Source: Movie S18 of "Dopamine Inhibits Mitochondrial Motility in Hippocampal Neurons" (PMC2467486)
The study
The authors film fluorescently labelled mitochondria in cultured rat hippocampal neurons (from E18 embryos, imaged at 17–21 days in vitro) before and after adding drugs that act on dopamine or serotonin signalling, and test the pathways involved.

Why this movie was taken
Because dopamine receptors can signal through cAMP, the authors raised cAMP directly with IBMX (100 µM). This is the two-hour recording after IBMX was added; Movie S17 is the recording before. Mitochondria carry MitoEYFP, delivered by lentivirus (shown green). It is a single panel, widefield fluorescence with a 63× objective. The study measures mitochondria in axon segments; the blue lines are drawn on the images and enclose one process, but the paper does not explain them. Frames are 30 s apart; the printed clock (h:min:s) runs from 00:00:00 to 01:59:28. Scale bar 10 µm.

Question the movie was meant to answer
How do the mitochondria behave over the two hours after IBMX is added, in terms of whether, how far and in which direction they move?

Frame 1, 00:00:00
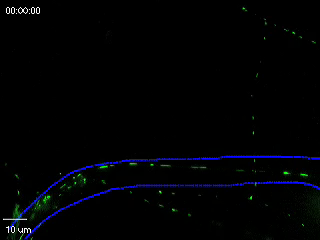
These hippocampal neurons supply their long processes with ATP and calcium buffering by distributing mitochondria along them, and MitoEYFP marks those organelles while leaving the rest of the cell dark. In axons generally, kinesin-1, linked through Miro and TRAK adaptors, carries mitochondria away from the soma along microtubules, while dynein carries them back. Many stay docked for long periods, held by anchors such as syntaphilin.

IBMX blocks phosphodiesterases, so cAMP made by basal adenylyl cyclase activity should accumulate and activate PKA and Epac. The experiment asks whether that alone, bypassing dopamine receptors, changes how many mitochondria move, how far and which way.

At the start of this recording, the outlined process holds separate, rod-shaped mitochondria a few micrometres long, lying in single file parallel to its axis with bare stretches between them, as expected for organelles aligned on microtubule bundles. Around the bend they are more crowded, over a diffuse glow, probably a thicker region or overlapping neurites partly out of focus. Fine neighbouring processes, one crossing the outlined one, carry shorter, dot-like mitochondria, an axon-like pattern.

One frame cannot distinguish docked from moving mitochondria. No soma is clearly identifiable, so anterograde and retrograde cannot yet be assigned; the crowded end may be nearer a cell body, but that is a guess.

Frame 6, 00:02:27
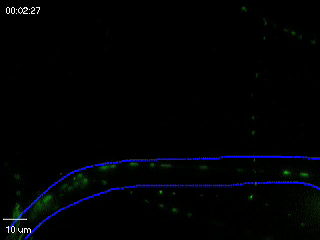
One mitochondrion in the outlined process is being carried by motors while its neighbours stay docked. At the start it formed the bendward part of what looked like a single long rod midway along the straight stretch; the far part of that rod is a docked mitochondrion, which remains. By the second frame the runner has left, and it travels toward the crowded bend. It passes through the positions of three stationary mitochondria, recognisable in between as a separate spot or as extra MitoEYFP signal on each, and now lies beside the pair just before the bend.

That is about 35 µm in under 2.5 minutes, 0.23 µm/s with no long pause or reversal, which fits sustained microtubule transport. Overlapping the docked ones without dragging them suggests passing rather than fusion, though 30 s sampling leaves its identity inferred. If the bend is somatic, dynein would be the motor.

The rest of the row holds position, so most are anchored. The general blurring is focus drift, not swelling. A single run cannot be credited to cAMP.

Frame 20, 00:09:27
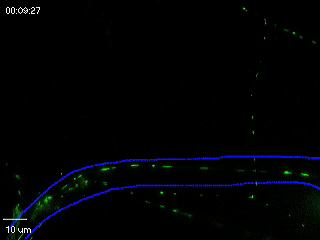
Docking holds most mitochondria through these seven minutes, but a second one is now running, in the slanting thin neurite below the outlined process. From about 00:07:30 a faint streak advances along it toward the bend, past dim, out-of-focus docked mitochondria; at 00:09:27 it lies between the two brightest-focused docked ones at the far end of the sharp row. That is nearly 30 µm in two minutes, about 0.24 µm/s, the first runner's speed, so it is probably motor-driven too.

The first runner continued past the pair by 00:03:00 and faded into the crowded bend over the next minute or two. Nearly every mitochondrion in the straight stretch and in the crossing neurite keeps its place and spacing; tiny shifts shared by neighbours are not transport.

As focus recovers, the glow at the bend resolves into many short rods and dots lying side by side, so much of it was defocused mitochondria; sharper outlines do not mean fragmentation.

If IBMX has raised cAMP by now, it has not released most mitochondria from their anchors, probably syntaphilin or actin-based tethers.

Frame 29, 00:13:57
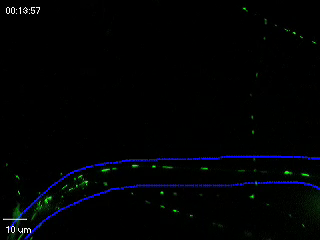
In the slanting thin neurite, the second runner keeps going toward the bend, now in stop-and-go fashion. It covers about 8 µm in the first 30 s, creeps only some 6–7 µm over the next two minutes past the docked mitochondria there, then jumps about 14 µm by 00:12:57, when a faint streak crosses the lower outline. Thirty seconds later it lies just bendward of the docked dot inside the outline, and then it is lost at the edge of the crowded rods. The docked dots keep their places, so it passed them, though identity across the largest jumps is inferred.

Fast runs separated by near-pauses suggest motors engaging and stalling, perhaps as Miro/TRAK adaptors or anchors compete. Its route shows that this thin neurite joins or runs alongside the others at the bend, so the crowding there comes at least partly from several neurites converging.

Mitochondria along the straight stretch of the outlined process remain docked. Both runs seen so far headed bendward, but two runs in different neurites do not establish a cAMP effect or a retrograde bias.

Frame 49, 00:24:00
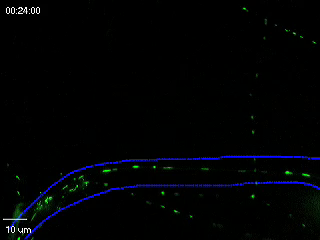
Docking now dominates almost completely. Over these ten minutes, the mitochondria along the straight stretch of the outlined process, in the crossing neurite and in the thin neurites below keep their order and spacing. I can follow no run in either direction. A mitochondrion moving at the first runner's 0.2 µm/s would take about eleven minutes to cross this field, so a sustained long run should have shown up, although brief or dim ones could be missed. The crowded rods at the bend keep much the same arrangement, with changes too small to separate from jiggling or focus. Neighbouring mitochondria share a shift of a few tenths of a micrometre, so the neurites probably moved slightly, carrying their anchored cargo.

The two early runs have therefore not grown into a wider release from anchors by 24 minutes. Either cAMP has risen without freeing docked mitochondria, or basal cyclase activity is too low for IBMX to raise it much. This movie cannot separate these, and whether mobility has fallen requires the pre-drug recording.

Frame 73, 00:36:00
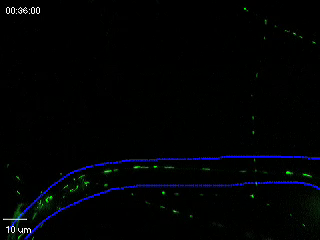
A third mitochondrion is on the move, again toward the bend, which ends the quiet spell. Until about 00:32 the outlined process keeps its docked row unchanged. At 00:32:00 a rod appears beside the outermost docked mitochondrion, where the process enters the field, and it then advances in every frame. It lies just beyond the docked mitochondrion midway along the straight stretch at 00:33:57, and between the small dot and the bright rod nearer the bend at 00:36:00. It has covered about 70 µm in four minutes, 0.29 µm/s, a little faster than the first runner and so probably motor-driven. It came in from outside the field, which rules out fission from any of the docked mitochondria seen here.

It passed seven docked mitochondria without displacing them, so the track is usable and they are held by their own anchors. All three runs so far head bendward, which hints at a bias, but the soma's position is unknown. Rare single runs still show no broad release from docking by cAMP.

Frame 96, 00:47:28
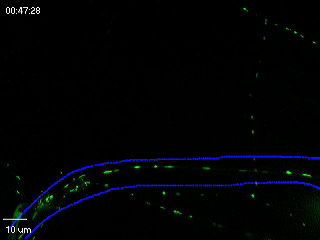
The third runner finishes its journey, and a slower one sets out in a neighbouring neurite. From its place against the bright mitochondrion nearer the bend, the third runner passes the pair and enters the crowded bend, reaching the brightest cluster there by 00:37:58 before it is lost among the rods. That is 40 µm in two minutes, 0.33 µm/s, so it ran across the whole field, about 110 µm, in six minutes without a stop of even one frame. Each docked mitochondrion keeps its length after it, which argues against lasting fusion.

From about 00:41:30 a fourth mitochondrion travels bendward along the slanting thin neurite. It passes the dim docked ones and the first sharp one, and at the end overlaps the next, making it look longer. It covered about 38 µm in six minutes, 0.1 µm/s, a third of the third runner's speed, with small steps in nearly every frame rather than long pauses.

The docked mitochondria of the outlined process keep their order and spacing. Transport therefore remains possible but rare 47 minutes after IBMX, with no sign that cAMP is progressively freeing anchored mitochondria.

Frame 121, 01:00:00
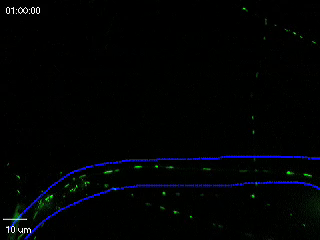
The fourth runner, in the slanting thin neurite, keeps moving toward the bend and then stops, a transport-to-pause transition. It hesitates for about a minute on the docked mitochondrion it had reached, moves on past the remaining ones in small steps, and by 00:54:00 lies on the lower outline. That is about 28 µm in 6.5 minutes, 0.07 µm/s, much slower than the runs in the outlined process. The docked mitochondria it overlapped return to their earlier length once it has passed.

The spot then stays there through 01:00:00, so its motors have probably stalled or an anchor, such as syntaphilin or actin, has captured it. Its route is the second runner's, so the two shared a track.

In the outlined process the row holds its order; one rod midway looks shorter, but nothing visibly leaves it. From about 00:48:30 to 00:58:30 a very dim spot, probably a small mitochondrion, creeps some 3 µm bendward toward the midway docked one, at under 0.01 µm/s. All four runs have gone bendward, yet at one hour they remain isolated.

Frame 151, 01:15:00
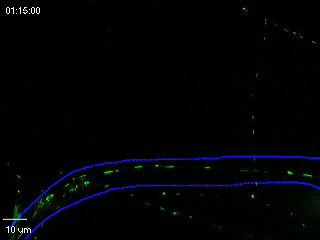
The mitochondrion that had paused on the lower outline moves again after about eight minutes, so its stop was temporary rather than lasting capture by an anchor. By 01:02:28 it has crept up to the docked mitochondrion just inside the outline. At 01:04:58 the two overlap, and by 01:07 it lies beyond, leaving that neighbour in place. It touches the edge of the crowded bend at 01:09:58 and is then lost among the rods there.

It covered only about 10 µm in nine or ten minutes, near 0.02 µm/s and roughly a tenth of the first runner's speed. It advances a little in almost every frame, so this is slow creep rather than long halts between fast runs, although 30 s sampling may hide brief runs and stalls, as weakly engaged motors would produce; opposing motors, tether drag or actin-based movement could also explain it. Its path strengthens the idea that neurites converge at the bend.

The docked mitochondria elsewhere hold their order, so 75 minutes of IBMX has produced no general release.

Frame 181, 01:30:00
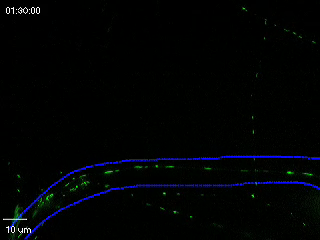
A fifth mitochondrion makes a long move along the outlined process, again toward the bend, after about seven minutes of docking alone. At 01:22:30 a small spot appears at the far end, where the process enters the field, and it then advances in every frame. At 01:27:28 it lies just bendward of the docked mitochondrion midway along the straight stretch, and at 01:30:00 just short of the rod that lies bendward of the small docked dot. It has covered about 71 µm in 7.5 minutes, averaging 0.16 µm/s and slowing to about 0.1 µm/s in the last minute. That fits motor transport, at about half the third runner's speed. It passed seven docked mitochondria without moving them, and having entered from outside it did not split off any of them.

The thin neurites show no clear transport, and the crowded rods at the bend broadly keep their arrangement. Five bendward runs and no followed outward run suggest a directional bias, but they are few and the soma remains unidentified. Ninety minutes after IBMX, anchoring still dominates.

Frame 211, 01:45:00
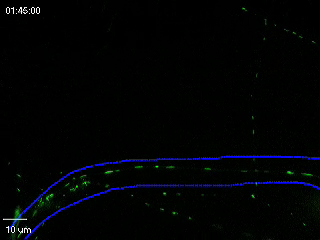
The fifth runner carries on into the bend, and then the outlined process returns to docking. It moves over the rod bendward of the small dot, which keeps its length, and by 01:32:28 lies at the far, normally dimmer member of the pair just before the bend, making it look brighter. That adds about 13 µm in 2.5 minutes, near 0.08 µm/s, about half its earlier average, so it slowed without stopping. It then speeds up slightly: by 01:33:30 it is just bendward of the pair, and it can be followed among the crowded rods to about 01:36:30, some 26 µm in four minutes, 0.11 µm/s. The pair looks as before, so there was no lasting fusion or capture there. In all it crossed about 110 µm in 14 minutes.

For the remaining eight minutes or so I can follow no run in the outlined process or thin neurites, and the docked mitochondria keep their order and spacing. A track that still carries cargo past anchored neighbours suggests that intact anchoring, rather than failed transport, keeps most mitochondria still 105 minutes after IBMX.

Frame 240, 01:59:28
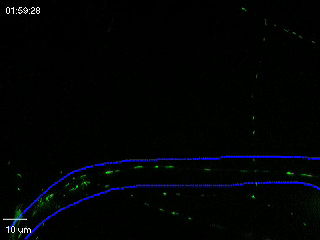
Docking holds through the end of the recording. Over these last fourteen minutes I can follow no run in the outlined process, the crossing neurite or the thin neurites below, and the docked mitochondria keep their order and spacing. The crowded rods at the bend also keep their arrangement. The midway rod looks thinner and dimmer, but nothing visibly leaves it, so slight defocus or bleaching is likelier than fission.

Across two hours, then, most mitochondria stayed anchored. The five runs I followed covered roughly 35 to 110 µm each within the field, averaging 0.1 to 0.3 µm/s while running, and all headed bendward. Two of them crossed the whole visible length of the outlined process. If the soma lies that way, dynein probably carried them. The motors and tracks therefore still work, and any rise in cAMP did not broadly overcome the anchors.

IBMX raises cAMP only as far as basal cyclase activity allows, and no cAMP readout is shown here. Whether these rare runs mean more, less or unchanged mobility depends on comparison with the pre-drug recording and other axons.

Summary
Motors carry axonal mitochondria along microtubules, while anchors hold most in place to supply local ATP and calcium buffering. MitoEYFP shows that balance here in IBMX, which should raise cAMP by blocking its breakdown.

Docking dominated. The row in the straight stretch of the outlined process kept its order for two hours. I followed five runs, all toward the crowded bend. Three were in the outlined process (00:00 to about 00:04; 00:32–00:38; 01:22:30–01:36:30) and two in the slanting thin neurite below it (about 00:07:30–00:13:30, and 00:41:30–01:10). The last two in the outlined process entered at the far edge and crossed the whole field, about 110 µm. The fourth run paused for eight minutes, then crept onward. Runners passed docked neighbours without visibly displacing them or lengthening them lastingly, so tracks worked and anchoring probably kept the rest still.

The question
After IBMX, most mitochondria stayed docked (compare 00:13:57, 00:47:28 and 01:59:28). Movers were rare: five runs of about 35–110 µm within the field, averaging about 0.23, 0.19, 0.30, 0.1 (before its pause) and 0.13 µm/s. The clearest intervals are 00:32:00–00:38:00 and 01:22:30–01:36:30. All headed bendward; I cannot call that retrograde because no soma is identified. Very dim or brief runs, and movement within the bend, could be missed.

Movie S17, the same field before IBMX, shows much more traffic in this process: about nine to eleven long bendward runs in two hours, mostly near 0.4 µm/s, against three at 0.16–0.29 µm/s over the same stretch after IBMX. Bendward runs predominated before the drug too, so the bias is not caused by IBMX. One clear outward run appeared before it, in the slanting neurite, and none after. In this axon, then, runs became rarer and slower after IBMX. One axon, no vehicle recording and no cAMP readout mean the movie cannot assign the fall to cAMP rather than to two more hours of imaging or to variation between periods.

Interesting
1. The fall in traffic is opposite to work in aged fly neurons, where knocking down a phosphodiesterase mobilised stationary mitochondria in both directions (PMC5912900). IBMX also blocks adenosine receptors, so it may raise neuronal activity; calcium influx promotes mitochondrial anchoring (PMC4930613). This is a guess. Forskolin or a PKA inhibitor, with calcium imaging and a vehicle control, would test it.

2. The docked row slid together away from the bend after IBMX, by about 2 µm midway and 1 µm at the far end by 01:15, then stopped; before IBMX it had slid about 2 µm toward the bend. The upper part of the crossing neurite moved less than 0.5 µm after IBMX, so this is not stage drift. The neurite or its cytoskeleton may be sliding or stretching with its anchored cargo, as axonal cytoskeleton and docked organelles do in bulk flow (PMC11524947). The shift is fairly certain, its cause is not. Labelled microtubules and a membrane dye would separate the two; uncorrected, it could be scored as slow transport.

3. The fourth runner travelled at 0.1 µm/s, paused, then crept at about 0.02 µm/s, while the second runner on the same track alternated fast runs and near-pauses. Weakly engaged motors, opposing motors or an actin tether could explain the slowing. Confidence is high for the slowing and low for the mechanism. Imaging at one frame per second, with actin disruption or syntaphilin knockdown, would distinguish these.

